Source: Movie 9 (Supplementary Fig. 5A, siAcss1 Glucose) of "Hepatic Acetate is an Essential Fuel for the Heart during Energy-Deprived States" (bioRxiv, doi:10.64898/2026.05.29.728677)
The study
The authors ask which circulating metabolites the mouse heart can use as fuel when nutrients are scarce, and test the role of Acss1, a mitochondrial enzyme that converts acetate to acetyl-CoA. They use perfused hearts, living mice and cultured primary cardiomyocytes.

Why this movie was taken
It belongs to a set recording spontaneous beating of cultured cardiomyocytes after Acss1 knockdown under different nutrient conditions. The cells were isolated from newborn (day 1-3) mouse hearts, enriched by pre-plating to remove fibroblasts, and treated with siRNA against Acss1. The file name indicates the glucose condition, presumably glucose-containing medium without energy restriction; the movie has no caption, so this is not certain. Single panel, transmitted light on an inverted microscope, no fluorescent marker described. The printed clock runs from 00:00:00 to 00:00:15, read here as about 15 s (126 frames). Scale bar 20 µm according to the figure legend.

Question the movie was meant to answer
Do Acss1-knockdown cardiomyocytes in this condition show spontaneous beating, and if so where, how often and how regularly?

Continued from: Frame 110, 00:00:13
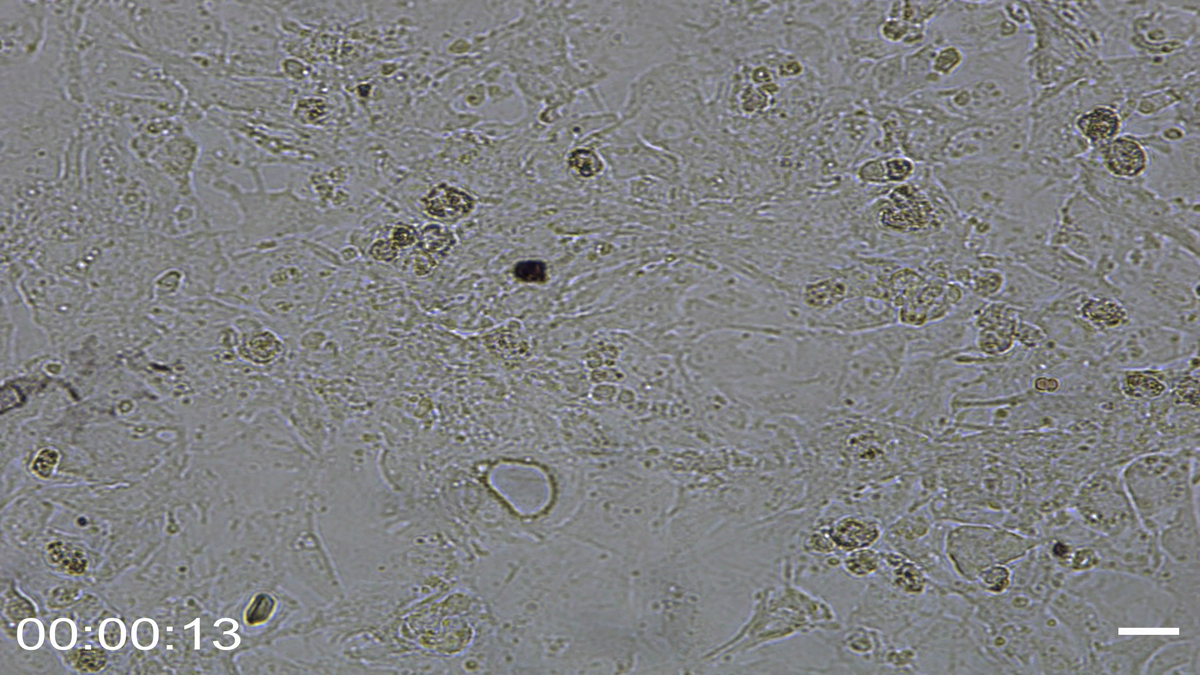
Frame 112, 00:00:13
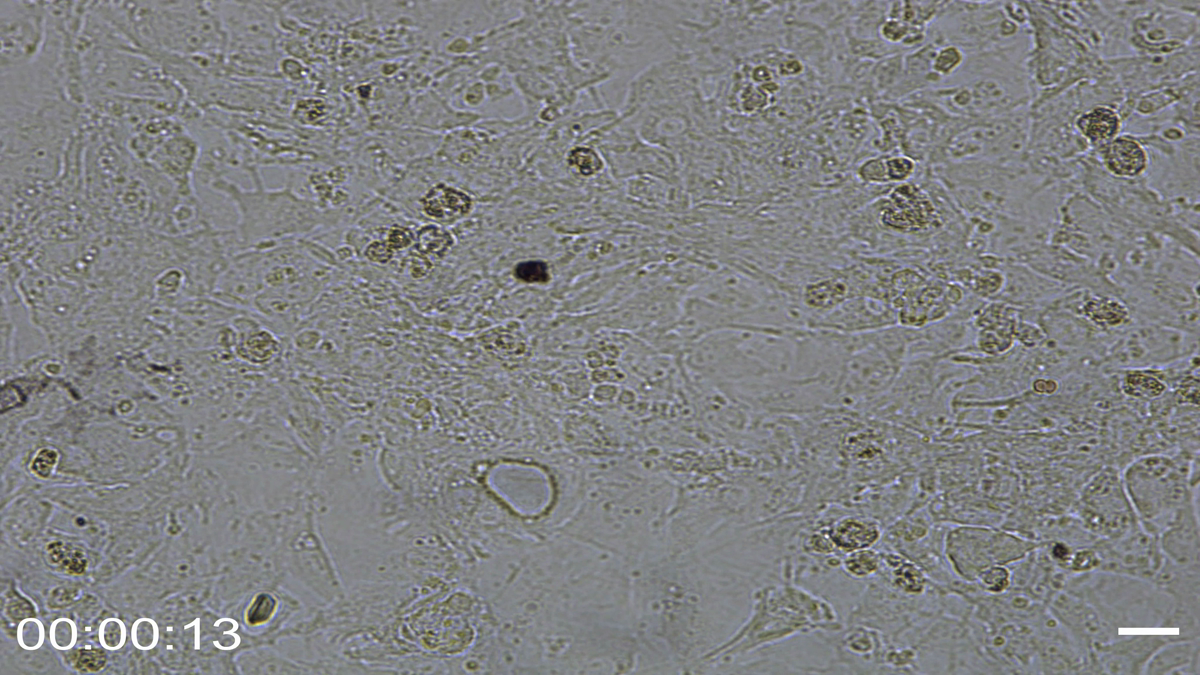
The layer relaxes, completing the beat that began at 13 s. Most of the return happens within the first eighth of a second: the small rounded cells slide back from their larger neighbour, the cells beyond the dark particle return the opposite way, and the sheet across the open gap recoils too. A small residue clears by the next frame, when the layer is at rest. Opposed recoil in separate parts of the layer again fits release of contracting tissue better than drift.

Calcium is probably being cleared by SERCA and the sodium-calcium exchanger, so myosin detaches and stretched attachments pull the cells back. The release is as fast and complete as after the beat at 6 s, with many contractions in between, so relaxation has not visibly slowed. ATP supply therefore still supports relaxation, but the movie does not identify the fuel, and timing is too coarse to measure small changes in relaxation speed.

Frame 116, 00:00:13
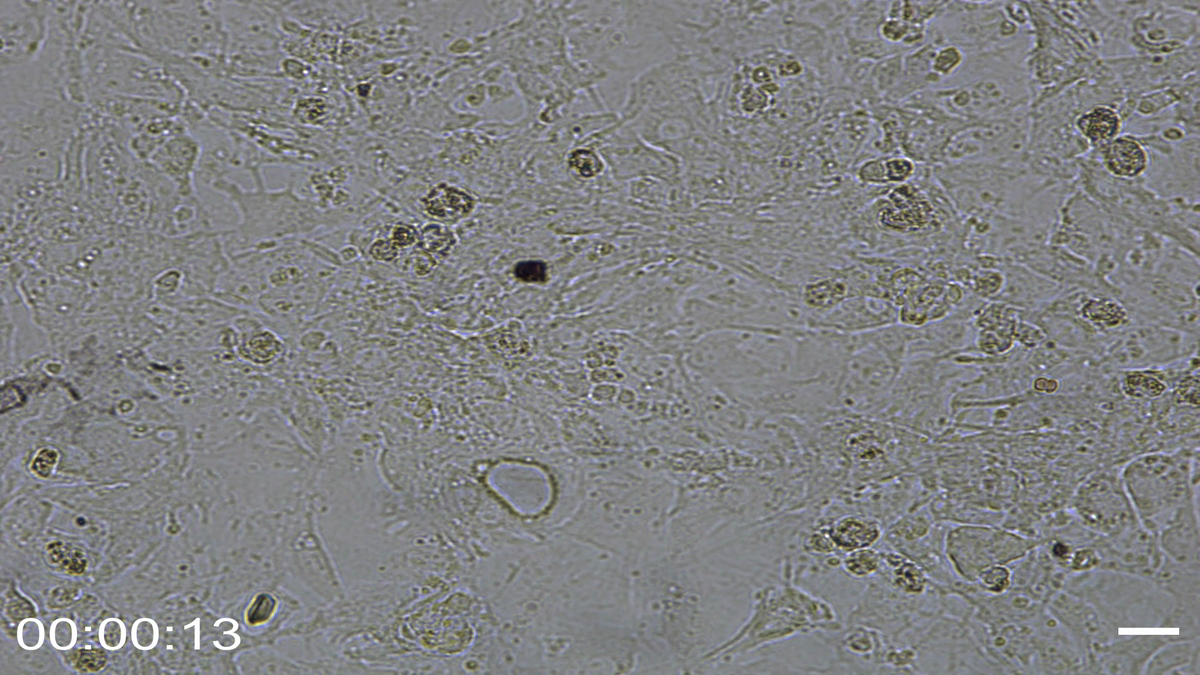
The layer rests for about half a second and then contracts strongly again just before 14 s, about 0.75 s after the previous beat. The small rounded cells jump toward the dark particle between consecutive frames, about an eighth of a second, and the cells beyond the particle are drawn back toward the patch. The upper layer and the sheet across the open gap shorten in the same frame, so about half of the field moves together; release is not yet visible.

The central patch shifts by nearly 1.9 µm, as much as in the previous beat. The cells therefore recover from one calcium release quickly enough to give another full contraction within three-quarters of a second, which requires L-type channels and ryanodine receptors to become available again and the store to be refilled. The shared timing again suggests electrical coupling across most of the layer, although it does not show where the beat started.

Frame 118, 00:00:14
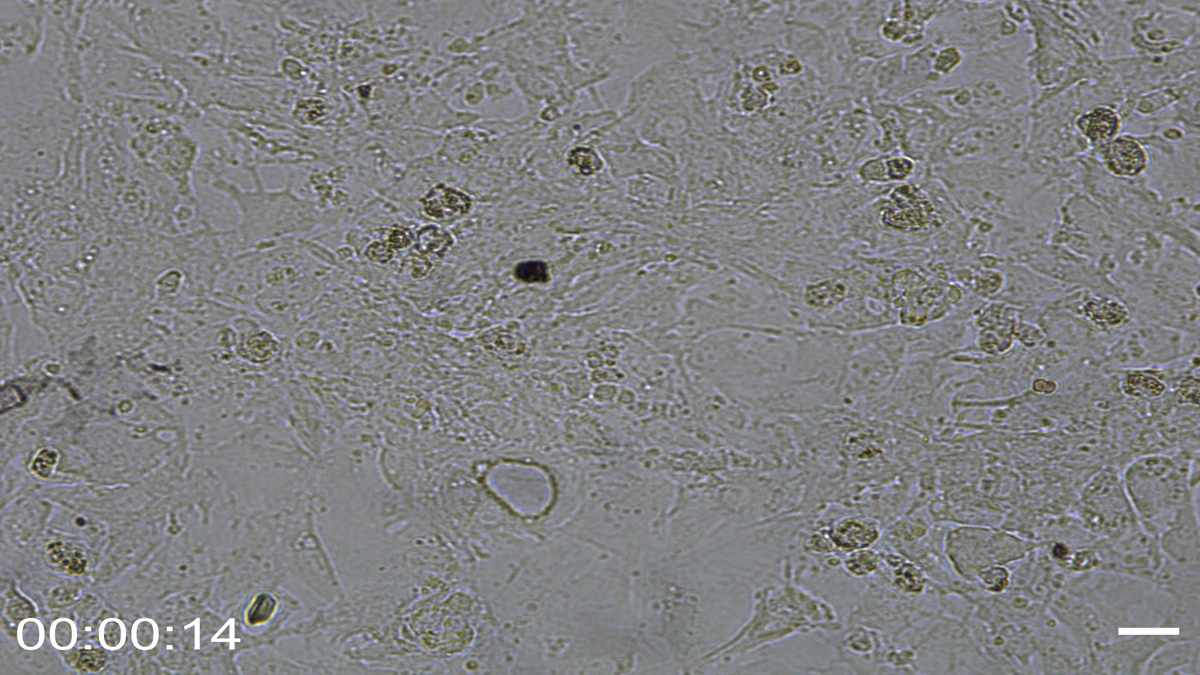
The layer relaxes over about a quarter of a second, completing the beat. The small rounded cells move away from their larger neighbour in two steps, with a third to a half of the displacement left after the first, and the cells beyond the dark particle and in the sheet across the open gap return as well. Those nearest the open gap are almost back after the first step, while the upper layer is still clearly displaced. Regions may therefore relax at slightly different times, although line-by-line camera readout could contribute.

The cells return to the same resting positions as before. Calcium is therefore probably being cleared fast enough for myosin to let go before the next trigger, which requires continuing ATP supply. Two strong beats have now come about 0.75 s apart with full release after each, within the range of intervals seen throughout, so this is the continuing uneven rhythm rather than a sudden burst.

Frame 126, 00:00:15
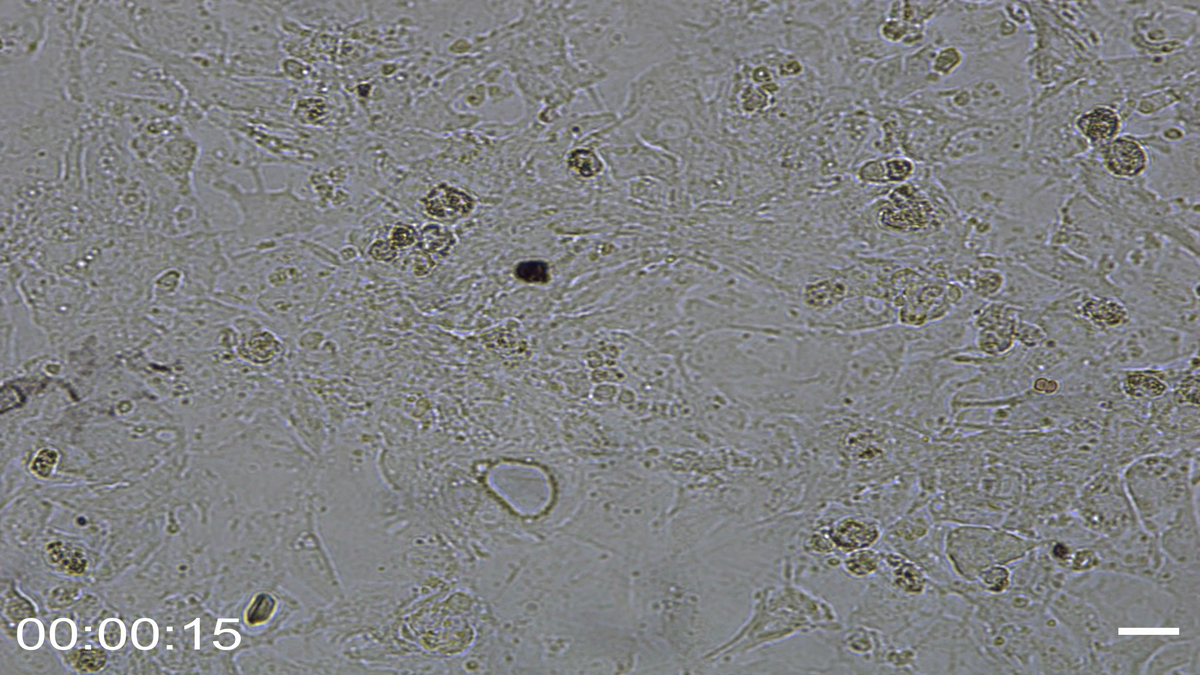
The layer beats at about 14.5 s, relaxes, and starts another contraction as the movie ends at 15 s. Both move the small rounded cells toward the dark particle and shorten the sheet beyond the open gap. The first is moderate, about 1.3 µm in the patch, and follows the previous beat by only 0.5 s. The last comes about 0.7 s later; its release is not recorded.

Overall, these siAcss1-treated cells beat spontaneously and together. Twenty-one contractions occur in 15 s, mostly 0.5 to 1 s apart, close to 87 per minute after the opening pause, and nearly every one is shared by separate parts of the layer. The rhythm is uneven and strength varies about twofold, without a steady decline. Fast, complete relaxation between beats shows that ATP supply is sufficient for repeated contraction and release. Whether glucose provides it, or Acss1 loss slows or disturbs the rhythm, needs replicated comparison with control-siRNA and other-fuel cultures.

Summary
Neonatal cardiomyocytes contract when depolarisation admits calcium through L-type channels, ryanodine receptors release more, and myosin pulls on actin. They relax as SERCA and the sodium-calcium exchanger clear the calcium. Calcium pumping and myosin cycling consume ATP, which glucose could supply without Acss1; calcium, ATP and knockdown are not visible here.

The layer rested for just over a second and then beat 21 times, the last still contracted as the movie ended. In strong beats about half of the field moved, including the patch between the small rounded cells and the dark particle, the upper layer, and a separate sheet beyond the open gap. The patch shifted by up to about 1.9 µm, and the cells returned to rest within roughly a quarter to a third of a second. The weakest beat, near 7.4 s, moved the patch about 0.8 µm; strong beats at 13 and 14 s show no steady decline. The cells therefore had enough ATP to contract and relax repeatedly, from an unidentified fuel.

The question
Answered for this field. These siAcss1-treated cells beat spontaneously, across most of the cell-covered layer, with the largest movement beside the small rounded cells. The rate is about 87 per minute once beating begins. The rhythm is irregular: gaps run from about 0.5 to 1.0 s, with a coefficient of variation near 0.23 that partly reflects frames only 0.12 s apart. Of the frames above, 5 s shows resting cells, while the first 6 s frame, the first and last 13 s frames and 15 s show contraction.

The set's control-siRNA glucose movie beats faster, about three times a second, while its siAcss1 movie with etomoxir shows no field-wide beat. Untreated glucose fields also beat unevenly, so irregularity alone is not a mark of Acss1 loss. These are single fields, and plating density, temperature or cell injury could explain differences in rate.

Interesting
1. Separate parts of the layer contract within about one frame of each other. Gap junctions probably carry a common depolarisation. I am confident of the shared timing, unsure of its origin, because line-by-line camera readout can mimic small delays. Fast calcium or voltage imaging, with a gap-junction blocker, would test this.

2. One granular cell group near the thin area also twitches alone, for example near 0.2, 0.9 and 6.0 s, between the shared beats. It may be a weakly coupled local pacemaker. Confidence in the movement is good, in the pacemaker role low. Calcium imaging and connexin-43 staining would help.

3. Pull strength varies about twofold and tends to be larger after longer rests, roughly 1.7 µm after gaps above 0.7 s against 1.3 µm after shorter ones. Store refilling and channel recovery could explain this, but there are exceptions and coarse sampling can miss peaks, so confidence is low. Faster recording of calcium and force under controlled pacing would test it.

